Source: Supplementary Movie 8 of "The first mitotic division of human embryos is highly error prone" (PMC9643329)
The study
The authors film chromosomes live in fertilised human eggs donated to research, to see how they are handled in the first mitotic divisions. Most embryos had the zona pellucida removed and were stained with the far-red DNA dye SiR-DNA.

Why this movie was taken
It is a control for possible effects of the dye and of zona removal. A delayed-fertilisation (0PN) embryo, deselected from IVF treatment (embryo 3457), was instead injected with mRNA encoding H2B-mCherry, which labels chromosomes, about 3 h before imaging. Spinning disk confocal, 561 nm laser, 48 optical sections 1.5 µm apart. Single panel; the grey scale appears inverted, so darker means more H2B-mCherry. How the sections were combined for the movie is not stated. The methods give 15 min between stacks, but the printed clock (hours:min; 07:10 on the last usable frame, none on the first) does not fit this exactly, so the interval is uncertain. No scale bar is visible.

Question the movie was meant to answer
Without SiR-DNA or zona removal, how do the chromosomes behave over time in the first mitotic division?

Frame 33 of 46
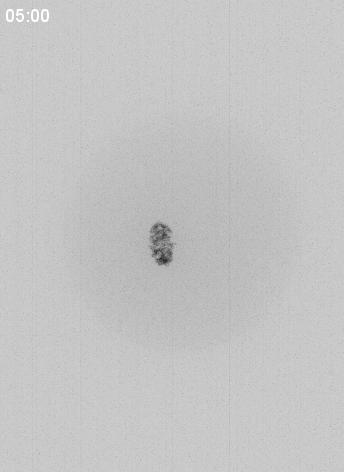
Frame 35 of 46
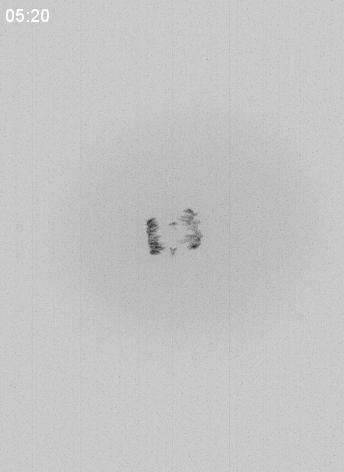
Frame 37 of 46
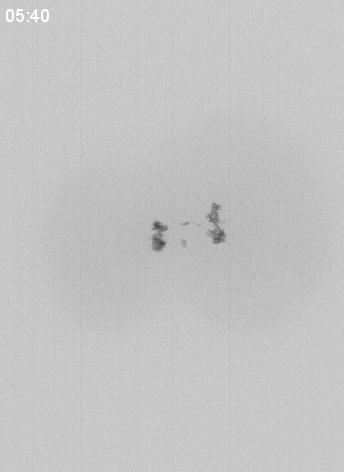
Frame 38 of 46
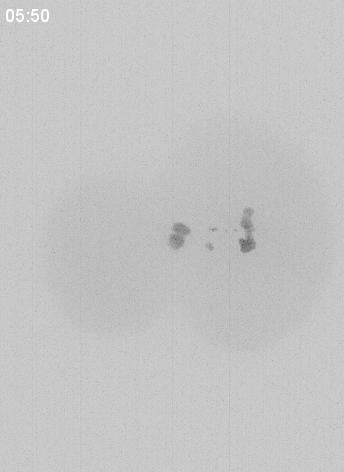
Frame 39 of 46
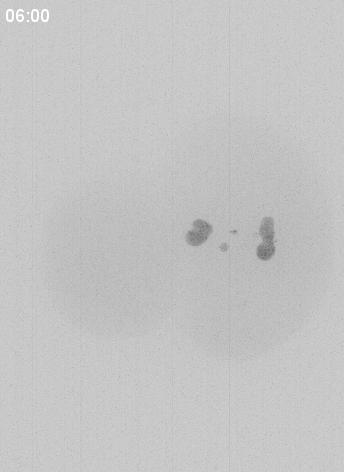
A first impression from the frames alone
The furrow forms near the old metaphase plate position while the chromatin array slides away from it. Seen: the plate sits off-centre in the zygote until 04:50. From 05:10 separation becomes one-sided: the set on the near-cortex side hardly moves outward and then moves back, while its sister travels into the larger cytoplasmic space. By 05:40 the constriction lies close to where the plate had been, not midway between the sets, and it stays roughly there as both sets pass to one side by 06:00. Established: in other cells furrow position is normally set by midzone and astral signals, and can be corrected if the spindle moves early. Inference: the cortex may have been specified at or just after anaphase onset and not updated as the elongating spindle moved toward the cell centre. This would explain mechanically how one division could give a binucleate and an anucleate cell.

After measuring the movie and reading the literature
One embryo's furrow missed its chromosome midpoint
In one human zygote the cell pinched in two close to where the chromosomes had been lined up, off-centre, and both separated chromosome sets ended on the same side, leaving the other side apparently without a nucleus.

What cannot be tested comes first: there is no 3D stack, membrane, cortical or microtubule signal, so when and how this furrow was specified is unknown. The finding rests on one embryo.

A dividing egg must put its furrow between the separating chromosome sets. Here it did not. The metaphase plate sat about 9 um off-centre. In anaphase the right set moved away while the left barely moved outward and then turned back. At 05:30 there was no furrow. At 05:40 a line through the paired notches passed within about 1 um of the old plate position and of the left set, but about 12 um from the midpoint between the sets; the lagging chromosomes were also well past it. A second measure, the narrowest width along the set axis, gave the same answer at 05:40 and 05:50, though at 06:00 it found no minimum in most outlines. The sets then moved on to one side while the embryo's edges stayed put. The published brightfield merge agrees that both DNA masses lie in one cell.

The geometry is confirmed in projection; the mechanism cannot be told. The midzone position 10-20 minutes before ingression lies only 5-7 um from the furrow, so a furrow fixed at anaphase onset cannot be separated from one fixed in mid-anaphase with the chromosomes later squeezed across. A later outline with three or more lobes leaves room for an extra aster.

The other movies do not establish a rule. The full pattern is in 0 of 2 informative movies. In Movie 1, whose plate was also off-centre, the early furrow lay beyond the near set and beyond the plate, yet the set then moved outward and each cell got one. In Movie 7 the sets went to opposite sides, but its furrow too was off the midpoint in one frame, so it is a weak control. Three movies could not test this.

The source paper reports the outcome: its Fig. 3c legend says the DNA went to one blastomere, 'suggestive of problems in cleavage furrow positioning'. Supplementary Figures 1-3 do not show this embryo. Anuclear blastomeres from cytokinesis uncoupled from segregation are known in cattle, mechanism unknown. What is left is one measured human case: the furrow near the old plate, not the current midpoint. Tests that would settle it are 3D registration of the original stacks and new embryos with a furrow marker and tubulin.

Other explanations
(a) Furrow correctly placed at the mid-anaphase midzone, then both sets pushed or pulled through during ingression. For: 5-7 um between f35-36 midpoint and f37 furrow. Against: lagging chromosomes already 24 px past the furrow at first ingression. 30%; overlaps the best reading.
(b) Extra aster or detached centrosome made a furrow at the outer pole. For: three or more lobes by f43-45; proposed for bovine anuclear blastomeres. Against: bipolar-looking plate and anaphase, a single furrow at f37-40. 25%.
(c) Projection or tilt. Against: the brightfield merge shows both DNA masses in the right-hand cell at 6:10. May bias distances. 10%.
(d) Whole-embryo drift: 2%.
(e) Injection, light or poor quality as the cause (0PN; ~5 h from pronuclear breakdown to anaphase, published median 135 min): not excludable, and bears on cause only.
Rivals overlap, so percentages do not sum to 100.

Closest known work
Nearest: PMC9643329 (source; opened), same embryo, same outcome, furrow positioning problem already suggested.
Nearest independent: PMC9528162 (bovine heterogoneic division; opened), live-imaged 2PN zygotes forming anuclear blastomeres, one in which a spindle failed to induce correct cytokinesis and gave an anuclear blastomere plus one with two copies of one parent's genome. Same: cytokinesis uncoupled from chromosome segregation. Differs: bovine, multipolar cleavage, mechanism called unknown (centrosome detachment suggested), no furrow-versus-plate measurement in the passages read.
PMC11199590 (human first spindles and multinucleation; opened at word hits only): no anucleate or furrow offset passage returned.
PMC4725770 (mouse zygote spindle centring) and PMC4536468 (metaphase plate position): search openings only, not opened.
Left as new: the 2D measurement in one human embryo that the furrow lay near the old plate and not at the midpoint, and the order of events.

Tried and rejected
Whole-embryo drift: rejected. Threshold effect: five outlines by notch line and five by width minimum agree in sign and size at f37-38; at f39 the width test mostly finds no minimum. 'Furrow forms at the old plate whenever the plate is off-centre': rejected, since Movie 1's shoulder lies 70-91 px beyond the registered plate at 02:45. 'Movie 7 is a clean bisecting control', as in my first version: withdrawn, 18-31 px offset at f16. Earlier furrow time: no reproducible furrow at f30-36. Movie 1 notch script failed first. Movies 2, 4, 9 unusable. The Methods' 15 min interval would stretch times, not geometry.

